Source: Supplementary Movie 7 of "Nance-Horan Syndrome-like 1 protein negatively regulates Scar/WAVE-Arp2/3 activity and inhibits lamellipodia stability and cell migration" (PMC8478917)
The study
The authors investigate the protein NHSL1 in cultured cells, asking where it is found, what it binds and whether it plays a part in cell migration. One focus is its relationship with the Scar/WAVE complex, a regulator of actin assembly.

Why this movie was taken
To look at a version of NHSL1 altered at the sites through which it contacts the Scar/WAVE complex (the SH3-binding sites for Abi, a member of that complex). The label "EGFP-NHSL1-SW-Mut" is this mutant fused to EGFP, expressed in B16-F1 mouse melanoma cells. Single panel, one greyscale channel: brightness reports the EGFP-tagged mutant protein. Live wide-field fluorescence time-lapse, one frame every 10 s; the printed clock (minutes:seconds) runs from 00:00 to 07:19 over 45 frames. Scale bar 20 µm. The caption does not state the coating under the cells; similar movies in the paper used laminin. There is no unaltered NHSL1 for comparison in this file.

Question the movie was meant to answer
Where in a living cell is the mutant protein found, and does its distribution change over time as the cell changes shape or moves?

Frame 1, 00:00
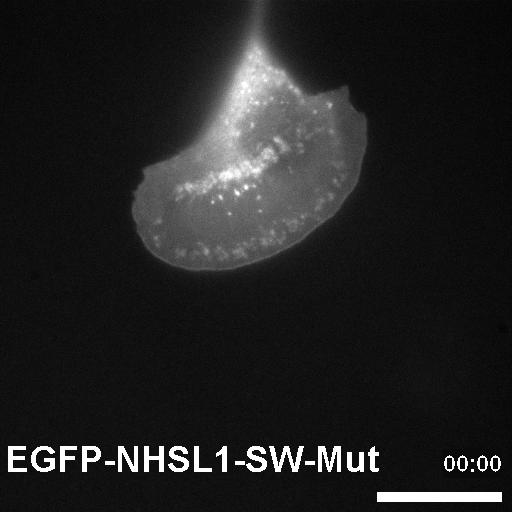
A B16-F1 melanoma cell crawls by pushing out a lamellipodium, a thin sheet driven by branched actin. From other work, active Rac switches on the Scar/WAVE complex at the membrane, which turns on Arp2/3 to nucleate new branches, while the cell body and tail follow behind. NHSL1 contacts this complex through the SH3 domain of Abi. This movie probes whether NHSL1 with those contact sites altered still reaches the places where the edge is built, and whether it stays there as the edge moves.

The cell is already strongly polarised, with a broad fan about 35–40 µm across opposite a tapered, drawn-out rear. The mutant protein traces the convex front as a thin, continuous line, so these contacts do not appear strictly necessary for edge localisation. Other binding partners probably hold it there, but without unaltered NHSL1 we cannot judge whether recruitment is weakened. The mutant also gathers in faint clusters a few micrometres behind the edge, in a dense band ahead of a dimmer oval that is probably the nucleus, and in discrete puncta that may be vesicles. No second marker identifies these structures. The cell body's haze partly reflects its thickness in wide-field. One frame cannot show whether the front is advancing.

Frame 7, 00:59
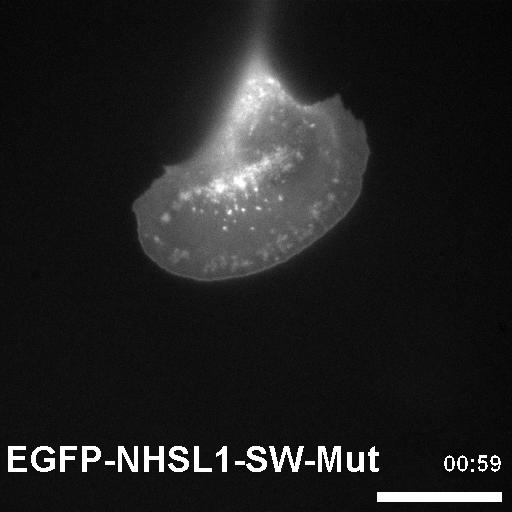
The cell is now clearly crawling. The broad front advances about 1.6 µm in the minute, probably because actin assembly under the membrane outpaces rearward flow. The rear keeps pace: the puncta packed in the back of the cell body are carried forward by the same 1.6 µm, while bright material in the neck of the tail draws in about 3 µm and the fan's rear margins move forward. Actomyosin contraction is a likely cause, but neither actin nor myosin is labelled.

The mutant protein stays as a thin line along the moving front, so its edge localisation persists during protrusion despite the altered Abi-binding sites. The belt of clusters stays about 3.4 µm behind the edge, yet single clusters creep forward more slowly than the edge and lose their shape within tens of seconds. The belt therefore keeps up mainly by forming new clusters ahead, as short-lived adhesions or membrane compartments would.

The dense band moves forward with the nucleus-like oval. New discrete puncta appear up to about 5 µm ahead of it and drift rearward at about 0.7 µm/min, so the band and puncta converge. Elsewhere, early endosomes make inward motor runs at micrometres per second (PMC3167862); this slow drift probably reflects coupling to rearward actin flow, although 10 s sampling could miss brief runs.

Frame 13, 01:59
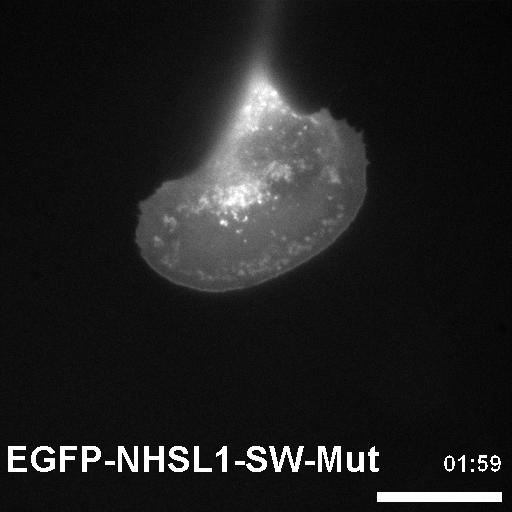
The cell keeps crawling steadily. The front gains about 1.8 µm in the minute, while the fan's rear corners draw in by a similar amount or more and turn jagged, as expected where adhesion gives way under tension. The mutant protein still marks the smooth, advancing front as a thin line. Continual replacement is more likely than carriage with the edge: in this cell type, bleached unaltered NHSL1 recovers at the edge as fast as its partner PPP2R1A, within seconds (PMC10272187). This movie cannot separate the two.

Behind the edge, the coarse clusters give way to finer spots in a band that stays about 3.4 µm behind the front. Several single spots hold nearly still relative to the substrate for half a minute or more while others appear ahead of them. That suggests turnover, possibly of adhesions or small membrane compartments.

The dense band ahead of the nucleus-like oval advances about 2 µm and condenses toward its middle, leaving a separate cluster to one side. The bright puncta ahead of it continue their slow rearward drift, at about 0.4 µm/min, and become fewer and more tightly grouped as the band closes on them. The band therefore probably takes in compartments that arrive from the front.

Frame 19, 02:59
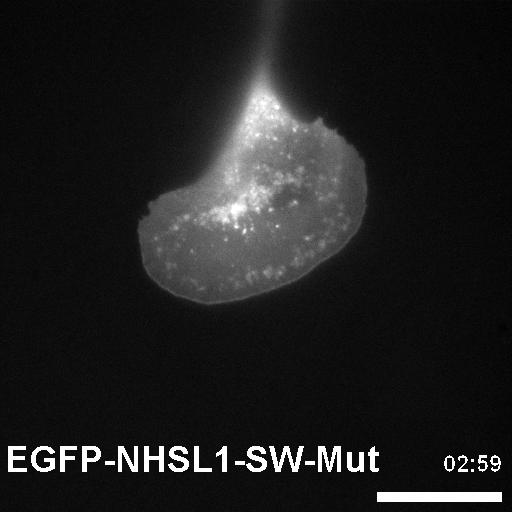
The cell keeps crawling at an even pace, with front and back still coupled. The front gains about 1.8 µm, the rear corner of the fan draws in by a similar amount and the jagged flank beneath it smooths out, as expected if small retraction points there let go. The tail stays drawn out, so it is probably still anchored.

The mutant protein remains a thin line along the advancing front. Behind it, the fine spots regroup into coarser, separate clusters in a looser band that moves forward but falls slightly behind the edge, while clusters in the trailing flank fade. A fine phase followed by a coarse one fits continual turnover better than one-way remodelling.

The dense band advances about 2 µm and becomes a narrower diagonal as the separate cluster merges into it. Just ahead, a dim oval a few micrometres wide becomes distinct, perhaps a vacuole or other organelle that excludes the protein. The few puncta ahead of the band keep drifting rearward, at roughly 0.7 µm/min, while the band comes up to meet them. So the band still collects compartments from the front side rather than visibly sending them out.

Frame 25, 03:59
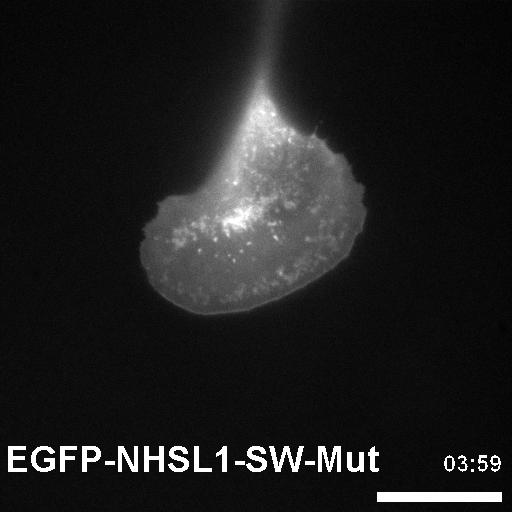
The cell keeps advancing at the same pace, about 1.8 µm along most of the front, while its flanks change from smooth to scalloped on both sides as the trailing margin retracts. Where the rear corner of the fan pulled in by about 2 µm, the cell leaves a thin strand reaching back toward the corner's earlier position. This is probably a retraction fibre held by a residual adhesion, which supports tension against attachment as the cause of the jagged outline.

The mutant protein remains a continuous line along the smooth front but is less distinct along the scalloped flanks, suggesting that it marks protruding membrane more than retracting membrane. Behind the front, spots become more numerous and the belt slips to about 4.2 µm from the edge. One bright cluster in it stays within about half a micrometre of the same place for the last 40 s as the edge moves on, as a substrate-attached structure would.

The dense band advances 1–2 µm and compacts. A new cluster appears inside the dim oval ahead of it, and the oval shrinks and becomes hard to delineate, making a stable vacuole less likely. Several puncta now lie scattered ahead of the band. They appear there, mostly 2–5 µm in front of it, and then drift slowly rearward, so they do not look like vesicles sent out from the band.

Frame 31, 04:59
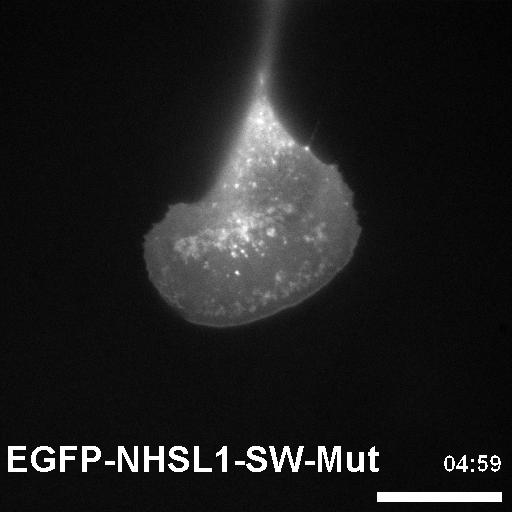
The cell keeps crawling, but its front begins to lose its evenness. Most of it gains about 2 µm, while the shoulder away from the strand stalls and slips back slightly, and the stall moves several micrometres along the edge toward the middle. Local actin assembly has probably weakened there, or membrane has lifted. The trailing flanks draw in and the fan narrows slightly. The thin strand at the rear corner lengthens as the margin withdraws, while its far end stays almost still, strengthening its reading as a retraction fibre. The mutant protein forms a bright spot at the fibre's base, perhaps where membrane or cytoplasm gathers, and the margin beside it becomes smooth and concave, as expected for an edge under tension between attachments.

The mutant protein still lines the advancing front but is less distinct at the stalled shoulder. Behind the front, the clusters keep turning over, and the bright one noted a minute ago stays within about 1 µm of its place.

The dense band loosens into a broader, patchier group, so its earlier compaction was temporary. Brighter puncta lie just ahead of it. The foremost appeared where it is, several micrometres ahead of the band, and drifts rearward at about 0.7 µm/min, so forward carriage with the cell does not explain it.

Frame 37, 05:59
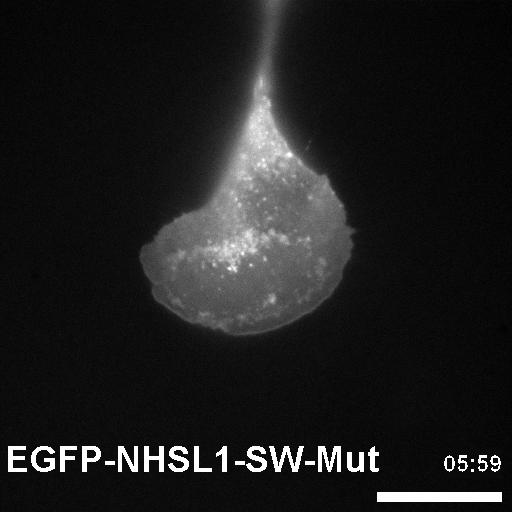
The cell keeps crawling but shifts where it protrudes. The stall travels along the edge: the shoulder where it began starts advancing again, by nearly 2 µm, while the stretch next to it, nearer the middle, gains only about 0.5 µm and turns stepped. The remaining front, toward the flank with the fibre, gains about 2.3 µm. Over about a minute and a half the stall has moved some 10 µm sideways, so a local loss of protrusion probably propagates along the lamellipodium and is followed by recovery. The mutant protein lines the front on both sides of it and is less distinct within it.

The retraction fibre shortens and fades to a beaded remnant as its far part disappears, probably because its far attachment is letting go. The opposite rear corner also retracts and smooths.

Behind the front, one bright cluster has held almost still for about 50 s and gained intensity. This suits a short-lived substrate-attached structure better than one carried with the edge, though adhesion is unproven.

The dense band advances and compacts. The foremost puncta drift slowly rearward as it closes on them, and several join it, again a flow of compartments toward the band.

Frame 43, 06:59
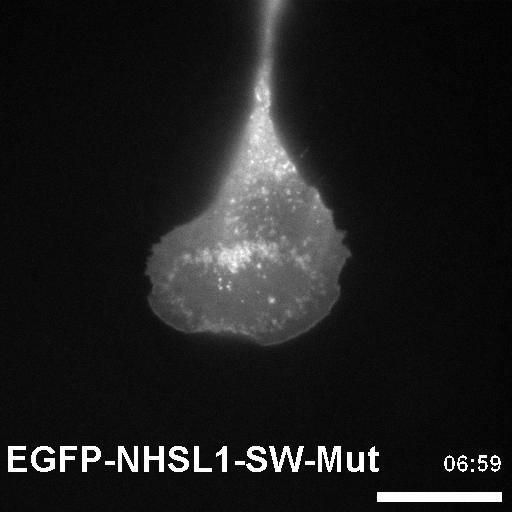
The cell keeps crawling, but its leading edge no longer advances as one sheet. One stretch of the front bulges forward about 2.5 µm, and the recovered shoulder on the other side gains almost as much. The stretch between them slows to about 1 µm, stalling and flattening during the last 20–30 s after part of it had briefly recovered. Protrusion therefore fails a second time in the same region. Notches also deepen where the front meets the flanks, and the flanks turn spiky as the rear margin draws in. Local actin assembly, rearward flow and adhesion are probably falling out of balance along the edge.

The mutant protein remains a clear line on the advancing bulge but forms an uneven, less distinct rim where the edge stalls, perhaps because the membrane there folds or lifts. This again links its sharp line with protrusion.

The bright cluster behind the front stays fixed for another minute and begins to shrink as the edge moves away, strengthening the case for a substrate-attached structure. New puncta appear about 3–4 µm ahead of the dense band and stay nearly still or drift slightly rearward, while the band spreads sideways. Compartments therefore still appear in front of the band and are overtaken by it.

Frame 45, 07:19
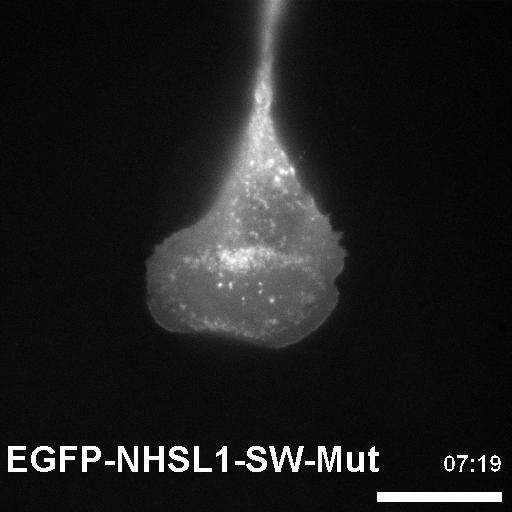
The cell keeps crawling unevenly, redistributing protrusion along its front. The bulge gains only about 0.5 µm in these 20 s, but its leading point moves about 2 µm sideways, while the neighbouring stretch remains stalled. The shoulder beyond that stall now advances fastest, by about 1 µm, and the notch beside it fills in to a smooth margin. The opposite notch sharpens as the spiky rear margin draws in, suggesting local shifts in assembly and adhesion rather than loss of polarity.

The mutant protein still lines the advancing bulge and the smoothed flank, and stays uneven at the stall. The bright cluster behind the front remains fixed, as a substrate-attached structure would, and is smaller again. Of the puncta ahead of the dense band, some regroup into two brighter spots while a separate pair becomes distinct, consistent with small vesicle movements or focus changes.

Throughout, the mutant remains at the moving edge, so the altered Abi contacts are not strictly required for localisation there; whether recruitment is weaker needs a measured comparison with the unaltered protein.

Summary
This B16-F1 cell crawls by coupling protrusion of a broad front to withdrawal of its flanks and body. From other work, Rac, Scar/WAVE and Arp2/3 build the branched actin that pushes such fronts; none is labelled here. The front gains about 12 µm over the movie (roughly 1.7 µm/min), and the dense band ahead of the nucleus-like oval keeps pace. Until about 04:00 the front advances as one smooth sheet, while the flanks become jagged and a probable retraction fibre appears. The tail stays drawn out behind the advancing body, as expected if it remains anchored. From just after 04:00 one shoulder stalls, and the stall moves some 10 µm along the edge in about a minute and a half, with protrusion recovering behind it. A second stall from about 06:30 leaves a flattened stretch between two advancing ones. The fan narrows from about 38 to 33 µm, but polarity survives. The mutant NHSL1 lines the protruding edge. Clusters behind it turn over, and puncta nearer the nucleus drift rearward and meet the advancing dense band.

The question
The movie answers where the mutant is clearly, and how it changes partly. Mutant NHSL1 is found along the leading edge, in clusters 3–4 µm behind it, in a dense band beside the nucleus-like oval, in puncta, and diffusely in the cytoplasm. The edge line persists through advance (00:00, 01:59, 03:59), so the altered Abi-binding sites are not strictly required for it. The line weakens along retracting flanks (03:59) and at stalls (04:59, 07:19), suggesting an association with protrusion. In the paper's other movies, EGFP alone shows no such line and unaltered NHSL1 shows a similar one, but recruitment was not compared quantitatively, and one cell cannot show whether migration is altered. Other routes to the edge exist: NHSL1 can also replace WAVE inside an alternative complex (PMC10272187), and pairing with endogenous NHSL1 could carry the mutant there.

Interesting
1. Single clusters behind the front hold nearly still relative to the substrate, one from about 03:20 to 04:50 and another from about 05:10 to 07:19, while new ones form closer to the edge. They may be adhesions, or membrane compartments tethered near them. Turnover is well supported; identity is uncertain. The belt is not obvious in the few unaltered-NHSL1 cells of the paper's other movies, which could reflect the mutation, expression level or cell state. TIRF imaging with paxillin and endosome markers, at matched expression, would separate these options.

2. Puncta appear up to several micrometres ahead of the dense band and mostly drift rearward, at about 0.3–0.7 µm/min, as the band advances onto them. A similar inward drift occurs with unaltered NHSL1. So the visible net movement is toward the band, and it gives no sign of a store supplying the front. The slow, steady drift suggests coupling to rearward actin flow more than rapid motor runs; confidence is moderate for direction and low for mechanism. Golgi, Rab5 and Rab11 markers, an actin label, fast imaging, nocodazole and endogenous tagging would test it.

3. The tail narrows and a small swelling with a dimmer centre becomes clear near its neck by 07:19. It could be membrane beading under tension or a trapped compartment. Confidence is low, since focus may contribute. A membrane dye, confocal sections and myosin inhibition would help.

